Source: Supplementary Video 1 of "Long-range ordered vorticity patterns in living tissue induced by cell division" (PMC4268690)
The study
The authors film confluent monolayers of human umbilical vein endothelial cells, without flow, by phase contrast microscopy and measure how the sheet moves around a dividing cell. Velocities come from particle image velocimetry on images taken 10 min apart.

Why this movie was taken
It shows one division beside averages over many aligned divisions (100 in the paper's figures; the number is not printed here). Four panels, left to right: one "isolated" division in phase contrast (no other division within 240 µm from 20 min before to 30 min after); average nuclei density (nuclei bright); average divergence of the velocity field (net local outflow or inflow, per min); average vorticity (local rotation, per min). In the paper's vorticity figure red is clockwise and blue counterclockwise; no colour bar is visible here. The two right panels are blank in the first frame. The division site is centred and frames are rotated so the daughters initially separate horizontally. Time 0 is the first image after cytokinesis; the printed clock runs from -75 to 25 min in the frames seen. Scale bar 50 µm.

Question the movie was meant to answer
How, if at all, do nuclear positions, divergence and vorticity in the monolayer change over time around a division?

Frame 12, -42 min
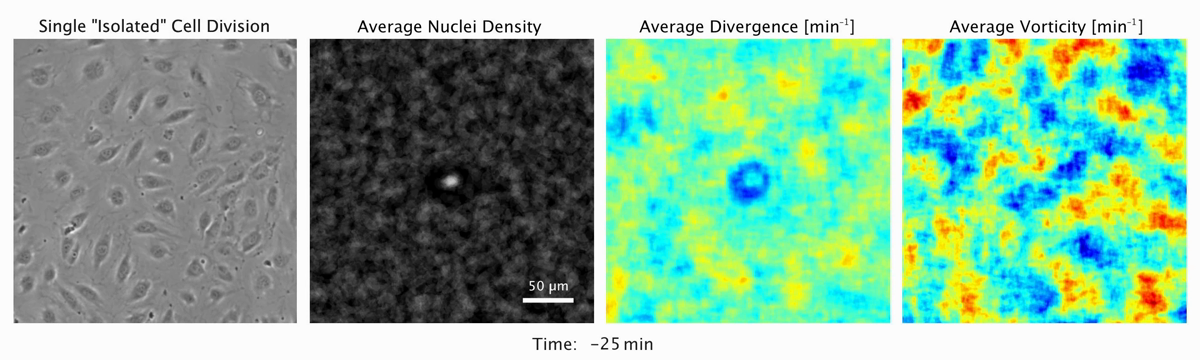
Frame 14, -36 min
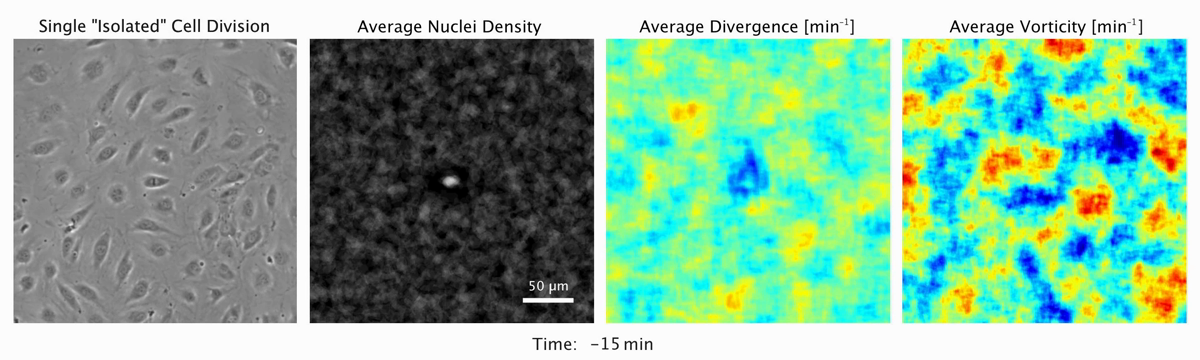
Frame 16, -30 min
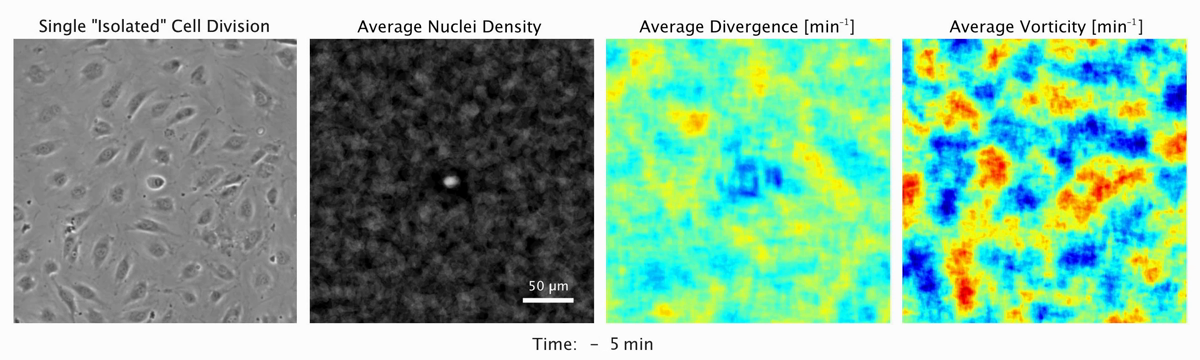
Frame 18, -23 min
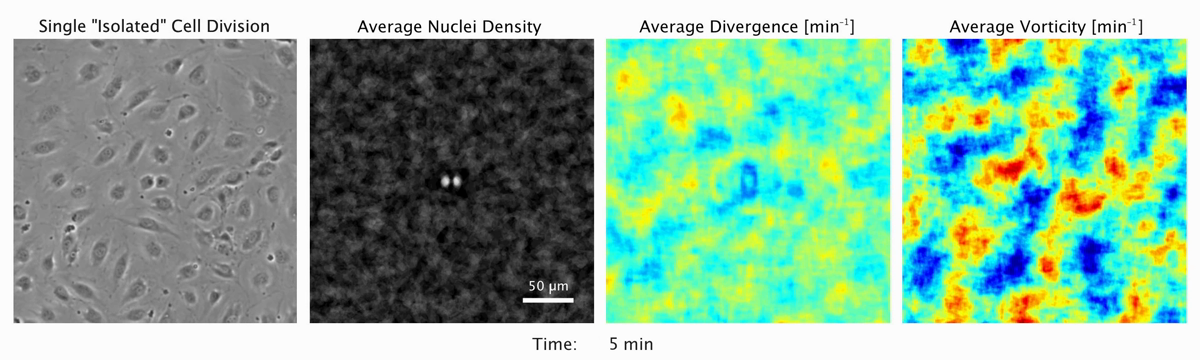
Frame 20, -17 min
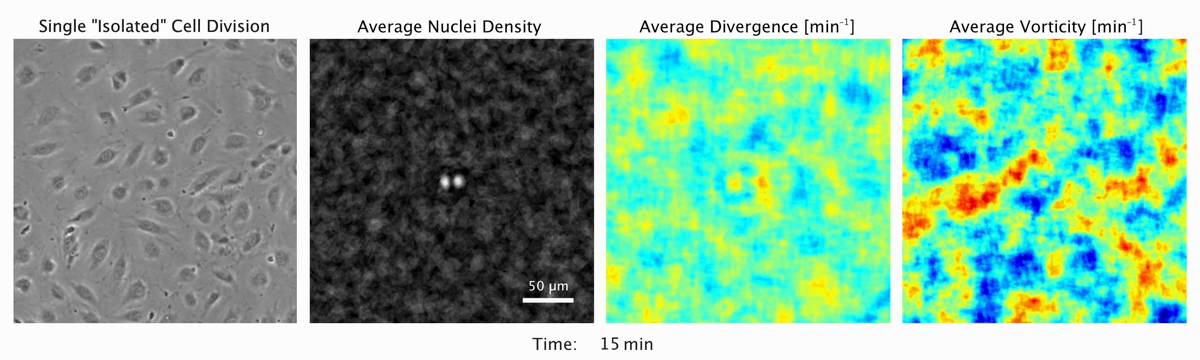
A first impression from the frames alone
The vortex quadrupole keeps its sign while divergence reverses. The -25, -15 and -5 min maps already show, unevenly, clockwise patches on one diagonal and counterclockwise patches on the other. The same assignment returns at 5, 25 and partly 35-45 min. Central divergence changes sign between 5 and 15 min. Each pre-division pattern alone could be chance, but repeated signs across separate 10-min steps are harder to dismiss. Inference: the mother is already an extensile force dipole along the spindle axis, narrowing across it before division and lengthening along it afterwards, so swirl direction follows axis and not whether cells shrink or spread.

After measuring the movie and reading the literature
Swirls beside a dividing cell: early onset uncertain
In one averaged movie, four swirls flank dividing endothelial cells within minutes after division, and a weak same-signed version appears up to about 30 minutes earlier, but it may be chance, and the mother's outline does not change as the proposed early stretching force requires.

The claim that the mother already stretches the sheet before division cannot be tested properly here, and the measurement that comes nearest goes against it. The movie holds only averages, so there is no bootstrap over divisions and no force.

A dividing endothelial cell draws its surroundings in as it rounds and pushes them out as its daughters respread. The reader noticed that the flanking swirls keep their handedness through that reversal. After division this is firm: the four-swirl amplitude is positive in 8 of 8 maps from 5 to 75 min, p = 0.002 for 5-45 min, and absent at 50-90 um. The paper reports the pattern, though as emerging about 30 min after division.

Before division the signal is weak. Only two maps, -25 and -15 min, precede the step containing cytokinesis and show it clearly. All four quadrants have the expected sign in both, and in none of the four maps from -75 to -45 min. Together they give p = 0.024 at 10-50 um, uncorrected, but p = 0.12 in the inner ring. Other places in the same maps reach 0.32 against 0.28 at the centre. Repetition is less telling than it looks: background swirls correlate at 0.46 over 10 min and 0.34 over 20. The two maps resemble the 25-min map no more than background does, though they resemble the 5-min map more.

The 25-min map matches the paper's 30-division supplement by eye, so the average is probably smaller than assumed. The divergence reversal is fragile too: the 100-division map at -5 min has a positive centre where the movie is negative.

The mother's outline was approximated by the nucleus-free zone around her. It is longer along the future axis from -80 min. Across the axis it narrows slightly between -30 and -20 min, but between -20 and -10 min it shortens along the axis, 33 to 27 pixels, and widens across. That predicts the opposite swirl. The curl-free strain is near zero. In HeLa cells, edge retraction in rounding correlates with the spindle axis. Narrowing across with lengthening along is clear only after cytokinesis.

I favour chance plus persistence in a small average. If the early swirl is real, tissue stretch that elongates the mother and sets the axis used for alignment is a simpler cause than her own force; neither was tested. No viewed figure plots vorticity before division; six supplementary figures were read as captions only.

Deciding test: individual fields, bootstrapped and realigned by mother long axis at -60 min, compared with elongated non-dividing cells.

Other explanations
For the pre-division signal:
1. Alignment (0.15): frames are rotated by division axis; local stretch that elongates the mother and orients her spindle averages to this sign without force from her. For: nucleus-free zone is already longer in x (33-35 v 24-25 px) from -80 to -30 min; the paper says tissue flows orient division axes. Against: quadrupole near zero until -45 min. Untested: realigning by mother long axis.
2. Mother as extensile dipole, narrowing across before division (0.05, the reader's). For: zone narrows 24 to 22 px across from -30 to -20 min; the 1 single cell shown also looks narrower. Against: from -20 to -10 min it shortens ALONG the axis, 33 to 27 px, and widens across, 22 to 24, predicting the opposite sign; curl-free strain is near zero (0.02, -0.01; background 0.05) and curl strain within 20 um only 0.135 and 0.136 against background 0.09-0.11. HeLa edge retraction correlates with the spindle axis. Force cannot be seen in velocity maps.
3. Other real flow, e.g. neighbours moving in, or the 20-um circulation radius picking up motion inside the mother (0.15). Untested.
The -5 map spans cytokinesis and is not evidence for a pre-anaphase dipole.

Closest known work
Nearest: PMC4268690 (source, opened): same quadrupole and divergence reversal after division; it places vortex emergence at about 30 min and the dipole at division. Left as new: same-signed amplitude already at 5 min, and weakly, unproven, at -25 and -15 min.
PMC4910015 (opened, passages): edge retraction in mitotic rounding correlates with the spindle axis, HeLa; no tissue flow; its direction argues against the reader's mechanism.
PMC11165716 (opened, passages): cell long axis and local stress predict division axis in fly epithelium; fits the alignment rival; no vorticity.
PMC4696517, PMC7423972 (search abstracts only): mitotic rounding force; no neighbour swirl.
The search allowance was exhausted; no pre-division vorticity measurement was found among the open titles/abstracts returned, a limited search.

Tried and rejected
Extensile mother narrowing across her axis: tested by nucleus-free zone and reconstructed strain, not supported. Could not be run: per-division bootstrap, realignment by mother long axis, traction, absolute strain (no colour bar), other movies. Failed or discarded steps: first colour inversion included white margin (redone in 18); surrogate script printed nothing (redone in 25); first nuclear measurement locked onto scale-bar lettering (nuclear part discarded; redone in 33). The n=30 identification is by eye, not by pixel correlation.

